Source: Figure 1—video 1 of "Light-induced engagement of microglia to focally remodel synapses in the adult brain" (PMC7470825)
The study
The authors use a two-photon laser to damage single synaptic sites in the retrosplenial cortex of living, anaesthetised adult male mice, imaged through a cranial window, and ask what microglia do in synaptic remodelling.

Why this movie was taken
It is the example for Spine-PD, photodamage (PD) aimed directly at one dendritic spine; other experiments aim beside a spine or beside an axonal bouton. The laser scans a line of about 1 µm for 1 s. Green is EGFP (Thy1 promoter) in a subset of cortical pyramidal neurons, here a dendrite; red is tdTomato in microglia (Cx3cr1-driven, tamoxifen-induced); yellow is green-red overlap, taken as apparent contact, though light microscopy cannot prove physical contact. An orange line marks the laser target. A title card reads "Spine-PD". One panel; the clock is in minutes. The 0' image is before damage, and later images run from 10' to 120'; the experiments were imaged every 10 min. No scale bar is visible in the frames supplied.

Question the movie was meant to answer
After laser damage to one spine, do nearby microglial processes and the dendrite's spines change over 2 h, and if so how, where and when?

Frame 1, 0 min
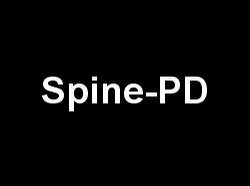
The system is a synaptic neighbourhood in the retrosplenial cortex of a living adult mouse: an EGFP-filled dendrite of a pyramidal neuron, its spines, and the tdTomato-labelled processes of nearby microglia. Each spine usually carries the receiving side of an excitatory synapse, with an actin skeleton that sets its shape and a thin neck that partly isolates it from the shaft. The presynaptic boutons and the astrocytes are present but unlabelled. From other work, microglia in healthy cortex hold their cell bodies fairly still while fine processes extend and retract over minutes, touching synapses briefly. Tissue damage releases ATP, and its breakdown product ADP acts on microglial P2Y12 receptors to draw processes toward the source.

The experiment scales that injury down to about a micrometre, aimed at one spine. It asks whether so small a lesion still recruits a process, and whether spines along the dendrite are then lost, spared or newly formed. Because both labels fill the cytoplasm, they report cell shape, not synaptic function or signalling.

This frame is only the title card, naming the direct spine-damage condition, so it shows no cells. The resting state of the dendrite and microglia must come from the pre-damage image.

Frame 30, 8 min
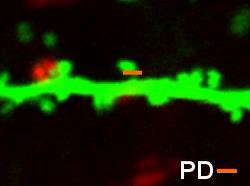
The dendrite and microglia are probably still in their resting state here. The frame carries the laser-target mark but no clock, so I read it as the pre-damage image rather than a response at 8 min. The dendrite bears spines on both sides. The targeted spine holds its EGFP-filled head off the shaft on a neck too thin or dim to resolve clearly, and the line crosses the lower edge of the head, toward the neck.

Microglia are already close by. A bulky tdTomato-labelled process abuts and partly overlaps a neighbouring spine along the same side of the dendrite, and a fainter one lies under the shaft almost opposite the target. This fits routine surveillance, though overlap cannot prove touch. No obvious process covers the target head, so later microglial signal there would be an arrival. The process beneath the shaft may be well placed to respond, but one image cannot show which processes are moving.

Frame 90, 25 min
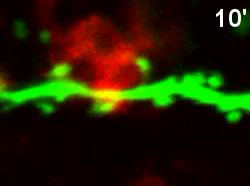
Microglia have mounted a fast, focused response. The clock confirms that the earlier image was the 0' baseline, and by 10' a broad tdTomato-labelled mass fills the previously empty space around the target and narrows onto the shaft, overlapping it and the spine on the opposite side. The bulky process that abutted the neighbouring spine at 0' is no longer there, so it may have been redirected toward the lesion, or left focus. Damage-directed processes in mouse cortex advance about 1–2 µm per minute (PMC6513965), fast enough for arrival within one imaging interval. Attraction by ATP/ADP through P2Y12 fits but is not measured here. Rounded dim areas within the mass could be gaps between lamellae or unlabelled structures being surrounded; they do not show phagocytosis.

The dendrite deforms too. Its shaft looks thinner and bows slightly away from the mass, while spines farther along barely move. Pushing by microglia or local swelling could explain this. The targeted spine is probably the smaller EGFP-filled head now displaced along the dendrite at the mass's edge. If so, it has survived the laser so far, though bleaching or a focus change could also make it look smaller.

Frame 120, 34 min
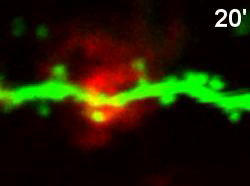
By 20' the microglial response has tightened around the dendrite and spread to its far side. The broad outer tdTomato signal has faded, the brightest part now sits against the shaft, and new signal extends beneath it, so processes seem to be consolidating at the lesion and wrapping the injured segment. P2Y12-guided extension followed by actin-driven reshaping would fit, though a small focal shift could also thin the outer mass.

The spine opposite the target has become a compact, rounded head embedded in tdTomato signal, and its link to the shaft is hard to see. It may be stretched on a thin neck or pinched from the shaft, but its EGFP shows that it has not been lost. The shaft sags further toward that side yet stays continuous, so the dendrite has not been severed.

The probable target spine is dimmer but now shows a neck, which supports survival so far. Other spines also dimmed, so its fading need not mean degeneration.

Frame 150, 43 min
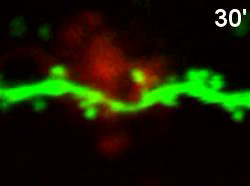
Microglia are loosening their hold on the injured shaft while staying close to the probable target spine. By 30', most tdTomato overlap with the shaft has gone, the main mass sits farther off and is dimmer, and the patch on the far side is now separate from the dendrite. The wrapping at 20' was therefore brief, probably because the damage signal was fading and processes were withdrawing, though a focal shift could add to the dimming. Signal persists beside the probable target spine's head and neck.

That spine's head is brighter and compact again, so its earlier dimming was not progressive loss. The opposite spine, now nearly free of tdTomato, appears to rejoin the shaft, which argues against its having been pinched off.

The shaft is thinner and more bowed even as overlap falls, which weakens direct microglial pushing as the cause. A dark gap fills the bend, perhaps an unlabelled swollen structure, or local tissue distortion. EGFP remains continuous along the shaft.

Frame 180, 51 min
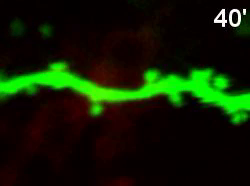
Microglia have largely disengaged by 40', and the dendrite is partly recovering its shape. The dense tdTomato mass is gone, leaving a weak patch that still straddles the shaft at the base of the opposite spine and thin sheets on both sides. On the target side one sheet outlines a rounded unlabelled space roughly 2 µm across, taking the laser line as 1 µm; on the far side faint strands border other dark spaces. Probably the damage signal has decayed and processes have retracted or spread thin around swollen, unlabelled neuropil, though plain gaps between lamellae would look alike. Some may have left the focal plane, since several spines, including distant ones, also change outline.

The shaft in the bend is thicker and brighter and sags about a third less, so its thinning was largely reversible, perhaps as local swelling subsided. Recovery alongside microglial withdrawal also leaves some role for mechanical pressure, which I had weakened at 30'. The opposite spine now joins the shaft by a visible neck, so it was probably never pinched off. A bright head near the probable target sits closer to the shaft: likely the same spine reoriented, but a neighbour replacing a lost target cannot be excluded.

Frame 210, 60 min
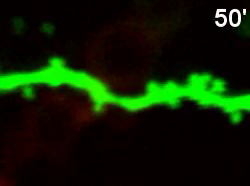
The dendrite bends again after microglia have largely withdrawn, so its recovery by 40' did not last. By 50' tdTomato overlap with the shaft is down to background apart from a faint patch beside the opposite spine, yet the shaft sags almost as deeply as at 30', by roughly 0.9 µm, and turns sharply just past that spine. Sustained microglial pushing is therefore less likely; residual swelling, cytoskeletal change or tissue distortion could hold the bend. The rounded space outlined by tdTomato at 40' persists in the bend, somewhat wider and fainter, and a second one is outlined on the far side beside the opposite spine. Thin microglial sheets may be enclosing swollen, unlabelled structures that displace the dendrite, but these could also be gaps between processes.

The probable target spine persists as a stubby projection merged with the shaft. The opposite spine looks shorter and dimmer but remains attached. Neither change shows shrinkage, because distant spines also change outline, suggesting a shift in focus or tilt. The shaft's outer edge bulges slightly at the bottom of the bend, too broadly to call a new spine. EGFP continuity shows that the branch remains intact.

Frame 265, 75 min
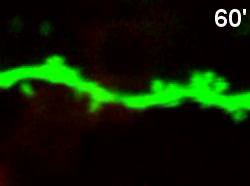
The dendrite stays as deeply bent as before while microglia remain largely withdrawn. By 60' the sharp turn past the opposite spine has eased into a gentler slope, but the sag is undiminished, so the bend has broadened without recovering. Residual swelling or cytoskeletal damage could hold it, and a change in tissue tilt could alter its outline. Just past that spine the shaft narrows and dims, perhaps a local constriction or a stretch passing out of focus; EGFP still bridges it, so I see no break.

Beside the opposite spine, a faint, blunt EGFP-filled projection now emerges from the same side of the shaft. It could be a new protrusion or an existing spine tilted into view; only persistence in later images would support growth. The probable target spine again stands out as a rounded head. The tdTomato outline of the rounded space in the bend is nearly gone, with only a weak haze left on both sides of the shaft, and the patch beside the opposite spine has faded, so the protrusion appears without obvious microglial contact at this time.

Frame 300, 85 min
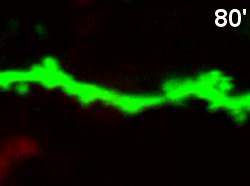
Microglia have left the injured segment almost bare, yet the dendrite is bent as deeply as at any time so far, about 1 µm, and its spines are still changing shape. By 80' only a trace of tdTomato remains beneath the shaft, and the rounded outline in the bend has gone. A brighter microglial process, in view since 70', has advanced slightly at some distance from the dendrite. It has not reached the lesion, so it looks like surveillance or an arm shifting into focus, not a second recruitment.

The opposite spine, distinct at 70', is now a short stub. It may be retracting or tilting into the shaft. The probable target spine, still a separate head at 70', has blurred into a broad EGFP-filled bulge, so neither its loss nor its survival can be read here. Beside it the shaft has thinned but stays continuous, and the narrowing seen at 60' has filled in, which argues against lasting constriction there.

The faint projection at 60' did not persist clearly, weakening the case for a new spine. The bulge at the bottom of the bend has persisted since 70', making it the better candidate for outgrowth, though a kink in the shaft could look similar.

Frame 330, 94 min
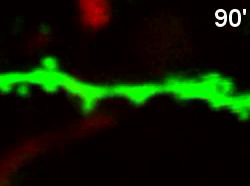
Microglia are returning toward the injured segment, this time as slender arms rather than an enveloping mass. By 90' the distant process seen at 80' appears as a long, thin tdTomato-labelled arm, its tip just beyond the opposite spine's head with a gap between them. A second, brighter process comes into view on the target side, still well off the shaft. Renewed surveillance is likely, so my 80' reading needs loosening: a weak second recruitment is possible, as is an arm moving into focus.

The dendrite has partly straightened: its sag has halved to about 0.5 µm and the stretch beyond the opposite spine runs nearly flat, so the bend is at least partly reversible. This comes with no dense microglial cover to release it. The opposite spine again projects clearly, which argues against retraction at 80'. The bulge beyond it persists as a tapered protrusion on this straighter shaft, making a simple kink less likely and outgrowth more plausible. The narrowing between them has returned, so a local constriction remains possible, though EGFP still bridges it. The probable target spine cannot be separated from the blurred shaft.

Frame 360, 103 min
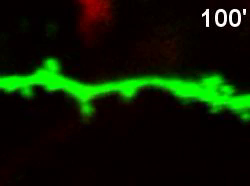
The injured branch is intact and carries a more spine-like protrusion, while the microglial arm below it has withdrawn or left focus. By 100' that tdTomato arm has faded to a trace ending near the tip of the opposite spine, so the approach at 90' did not become renewed wrapping. On the target side, the other process sends a dim tongue toward the shaft without reaching it, which fits continued surveillance.

The opposite spine now shows a head on a visible neck. The protrusion beyond it has lost its broad, tapered base and become a short, rounded stub, strengthening the case for a new spine, although a tilted existing spine remains possible. EGFP fills the narrowing between them, so a lasting constriction is unlikely.

The shaft now arches toward the target side, so the straightening at 90' was not a settled recovery; tissue tilt may contribute. No separate head stands out along the smooth, arched stretch where I had placed the probable target spine, making its loss more plausible but unproven.

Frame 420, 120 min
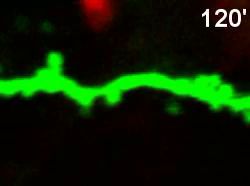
By two hours the dendrite has kept a rounded, spine-like protrusion at the lesion, while microglia remain clear of it. The protrusion, a short stub at 100', persists at 110' and is a fuller EGFP-filled head at 120', which strengthens the case for a new spine formed near the damage. Its base has also closed on the opposite spine, from about 2.7 µm away at 90' to 1.4 µm. A spine base is unlikely to slide that far, so tilt or bending of the shaft probably contributes, and the identity of the protrusion across these images stays uncertain. Whether it carries a synapse is unknown.

The target-side surface stays smooth through all three images, making loss of the targeted spine more likely, though a head hidden above or below the shaft remains possible. The opposite spine shortens and its tip dims, perhaps leaving focus. Farther along the far side, a faint EGFP-filled projection at 110' becomes a detached-looking spot at 120'. It lies about where a spine stood at baseline, so it is probably that spine's head coming back into view, not new growth.

Nearby microglia look like routine surveillance: the target-side process shortens at 110' and extends again to a blunt end by 120', and another appears at 110' farther along, then fades. Recruitment was therefore early and transient, and the branch survived intact.

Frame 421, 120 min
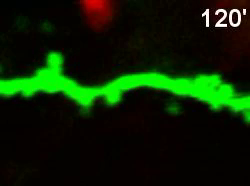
The dendrite and microglia show no further change: the clock still reads 120' and the image is the same one held on screen, so no biological time has passed. This repeat therefore cannot count as extra persistence for the new spine-like protrusion, or test whether the faint EGFP spot farther along is the head of the old far-side spine.

The movie's answer rests on the sequence already seen. Microglia massed at the lesion by 10' and had largely disengaged by 40', while the clearest candidate for a new spine took shape later, without dense tdTomato cover. If it is new, early microglial contact may have helped prepare the site, but the injured dendrite could also have regrown a protrusion by its own actin remodelling. In the study's matching example from a microglia-depleted brain, the target head vanished by 10' and the shaft did not sag toward the side away from the laser, but one dendrite in each condition cannot separate these causes. Probable loss of the target spine and survival of the shaft remain the best reading here.

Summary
Microglia survey cortical synapses with motile processes, and from other work, ATP released by damage draws those processes in through P2Y12 (PMC6513965). Here, tdTomato-labelled processes flanked the dendrite at 0'. By 10' they had massed at the lesion, overlapping the shaft and the spine opposite the target, and by 20' they had spread to the far side. Overlap fell at 30'. At 40'–60' only a weak patch and thin sheets remained, outlining rounded unlabelled spaces 2–3 µm across. The damage signal had probably decayed and processes withdrawn, with focus changes contributing. From 70' to 120' processes reappeared nearby without enveloping the shaft again.

The EGFP-filled dendrite bowed and thinned at 10'–30'. It regained width at 40' but sagged again, by about 1 µm, at 50'–80' before partly straightening at 90'; it stayed continuous. The probable target spine could be followed, uncertainly, to about 70', and no head stood out there at 100'–120'. The opposite spine survived. A bulge at the bottom of the bend at 50' became a tapered protrusion at 90', a stub at 100' and a rounded, spine-like protrusion at 120', probably built by actin remodelling.

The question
The movie answers partly. It clearly shows early, local and transient microglial recruitment: tdTomato signal surrounds the lesion at 10'–20', loosens at 30' and is down to traces by 50'. Spine change is less certain. The target spine was probably lost late (smooth surface at 100'–120'), and a new spine probably formed on the opposite side of the shaft, near the opposite spine (90'–120'). Shaft bending, tilt and focus shifts make identities uncertain: the candidate's base closes on the opposite spine from about 2.7 to 1.4 µm between 90' and 120'. In two other examples from the study with microglia present, one aimed at a spine and one beside a spine, dense cover lasted well beyond 40', so this quick release is not universal. The sequence places microglial contact before the candidate spine, but one branch cannot show that microglia caused its formation or the loss.

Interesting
1. The shaft sags as deeply at 50'–80', after withdrawal, as at 30', which argues against sustained microglial pressure. A beside-the-spine example with long microglial cover bends much less, and a microglia-depleted spine-damage example does not sag away from the laser. Swollen, unlabelled neuropil, perhaps the rounded spaces, or cytoskeletal damage could hold the bend. I am fairly sure it changes shape, unsure why. Test: full z-stacks with labelled astrocytes and extracellular space, across many lesions with and without microglia.

2. The opposite spine survives being embedded in microglial signal at 20'. Close contact may therefore be compatible with sparing, or even protection. Survival is fairly certain, contact and protection are not. Test: follow contacted and uncontacted spines after damage, block P2Y12, and confirm contact by correlative electron microscopy.

3. The candidate spine takes shape after dense microglial cover has gone. In developing cortex, microglial contact triggers filopodia at postnatal days 8–10 but not at 12–30 (PMC5007295), so priming by contact in this adult would need injury to restore that ability; the dendrite could also regrow by itself. I am moderately sure of the order and unsure of the link. Test: compare new-spine rates with and without microglia over many lesions, image more often for days, and label PSD-95 to see whether a synapse forms.

